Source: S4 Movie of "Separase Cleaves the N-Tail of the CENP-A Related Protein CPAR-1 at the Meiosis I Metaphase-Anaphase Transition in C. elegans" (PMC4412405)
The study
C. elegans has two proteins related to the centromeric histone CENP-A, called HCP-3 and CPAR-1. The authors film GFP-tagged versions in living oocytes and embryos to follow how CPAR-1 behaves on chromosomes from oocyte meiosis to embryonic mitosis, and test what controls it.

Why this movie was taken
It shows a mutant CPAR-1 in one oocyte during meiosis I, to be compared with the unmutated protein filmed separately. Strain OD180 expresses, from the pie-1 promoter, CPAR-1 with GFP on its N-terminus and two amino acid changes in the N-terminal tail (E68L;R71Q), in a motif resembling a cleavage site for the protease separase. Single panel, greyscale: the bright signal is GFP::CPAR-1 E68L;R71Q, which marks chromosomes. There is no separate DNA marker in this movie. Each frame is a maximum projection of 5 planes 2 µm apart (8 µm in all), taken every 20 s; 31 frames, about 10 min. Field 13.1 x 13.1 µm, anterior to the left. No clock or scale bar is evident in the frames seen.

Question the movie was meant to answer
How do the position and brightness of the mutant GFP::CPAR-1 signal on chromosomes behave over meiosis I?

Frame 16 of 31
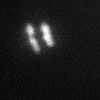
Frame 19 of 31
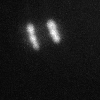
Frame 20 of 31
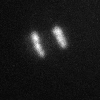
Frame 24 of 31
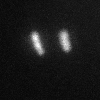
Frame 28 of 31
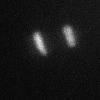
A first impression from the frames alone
Mutant CPAR-1 keeps its N-terminal GFP on chromosomes through the whole of visible anaphase I. Seen: both sets stay bright from the first parting to the end, with no one-frame drop; the decline is slow. Per the notes, the unmutated protein loses most of its GFP within three frames, at a spacing this oocyte passes without loss. Inference: residues E68/R71 are needed for the tail to be removed. Separase is the likely enzyme because of the motif and timing, but this movie does not show cleavage.

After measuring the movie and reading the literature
Mutant CPAR-1 keeps its GFP through anaphase I
In the one filmed worm egg with two amino acids changed in the tail of the histone variant CPAR-1, the fluorescent tag stays on chromosomes as they separate, whereas in the one filmed egg with the normal protein most of it is gone within a minute; this is the paper's own stated result.

The observation is correct, and it is the result for which the movie was published. What the movies lack should come first: one mutant oocyte, one wild-type oocyte, no DNA marker in the mutant, and no test of the enzyme. They show retention, not cleavage.

In this oocyte the bivalents line up, turn and split into two homolog sets that move to 4 um apart. Mutant GFP::CPAR-1 stays on both. Its total signal is 80-89k grey levels through frame 15 and 63k at frame 31, and no single step loses more than 6.6%.

The same measure finds the wild-type event. In S2, GFP::CPAR-1 falls 64% in one 20 s step and 91% in three, while H2B in that oocyte does not change. Aligned by how deep the gap between the sets is, this loss matches mutant frames 13-15, where the mutant is flat. One minute after the aligned point the mutant keeps 0.96 of its signal and the wild type 0.06. The reader's window starts at the end of the informative interval, but the conclusion is unaffected.

Display rescaling was the artefact most worth excluding. Stretching a weakened image would have raised the background, which instead falls smoothly. The slow fall does not look like steady bleaching alone, because it begins only when the sets part. However, H2B and C-terminally tagged CPAR-1 fall as much or more over the matched 13 frames (0.71 and 0.63, against 0.75). Changing shape, depth and some bleaching are enough; this is inference, and slight cleavage could not be seen.

The interpretation holds as far as it goes. Retention of the C-terminal tag means that the wild type releases its tail rather than leaving chromatin. The mutant indicates that E68/R71 are needed for release. Promoter differs between the two filmed strains, but the paper's pie-1 wild-type line OD82 also loses GFP. Separase depletion keeps about half the GFP in embryos (Fig 4C, n = 5). Direct cutting remains an inference, at about 80%: biochemical evidence is missing, and HCP-3 has the same motif without comparable cleavage, according to the authors.

Novelty is nil. The abstract, Results and Fig 5C (0.85 +/- 0.09, n = 10, against 0.04 +/- 0.05, n = 12), with S4 Movie cited, all state it. Later papers cite it for the motif and as a separase biosensor. A remark on ordinary separation speed in the mutant rests on one oocyte, and the wild-type oocyte was slower at first.

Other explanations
1. Display rescaling hides a loss. For: peak pixels sit near 255 until frame 25. Against: background falls smoothly, and S2 shows the drop by the same measure. <2%.
2. Promoter or copy-number difference: overexpression saturates the protease. For: OD180 is a pie-1 biolistic line, the S2 comparison a single copy. Against: pie-1 WT OD82 loses GFP (Fig 3A). About 3%; matched levels not shown.
3. Separase inactive in this oocyte. Against: homologs separate, to 4 um. <1%.
4. The mutation alters tail fold or docking, or blocks another protease acting after separase. For: no in vitro cleavage; the motif is not sufficient in HCP-3. Not excluded, about 15%.
5. The slow decline is partial cleavage of the mutant. For: it starts only when the sets part, not before. Against: H2B and CPAR-1::GFP, which cannot lose GFP this way, fall as much or more over the matched interval (0.71 and 0.63 against 0.75). About 5%; a few per cent of cleavage could not be seen in one oocyte.

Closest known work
PMC4412405 (source, opened): nearest, and the same result from the same movie, quantified. Left over here: only a frame-by-frame curve and stage alignment; nothing biological is new.
PMC9577544 (opened, keyword passages): cites the source for CPAR-1 cleavage and surveys the ExxR motif across HCP-3 paralogs, calling it necessary but not sufficient; no passage on filming the mutant.
PMC10760073 (opened, keyword passages): cites the source among separase biosensors.
PMC12017502 (opened, keyword passages): mouse oocyte H2B-mCherry-Scc1-eGFP separase sensor; same principle, different species and substrate.
PMC4171520 (opened, keyword passages): protease-dead separase in C. elegans; no CPAR-1 passage returned.
PMC8259991 (opened, keyword passages): C. elegans CENP-A N-tail; no separase or CPAR-1 passage returned.

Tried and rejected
Per-frame rescaling, saturation, repeated frames and partial cleavage were tested and do not explain the retention. Steady bleaching as the only cause of the slow decline was dropped, because there is no fall before frame 15. Alignment by centroid distance failed before the sets resolve, so dip depth was used; that fit fails in S3 frames 19, 20 and 28, which were not used. The left-right brightness difference was set aside: S3 reverses which set is brighter late in the film. GFP::HCP-3 in S1 falls to 0.52 of its early value three frames after the aligned point, but was already falling 9% per frame before it, with falling background and no histone channel in that movie; it does not serve as a clean retention control and is outside this finding.

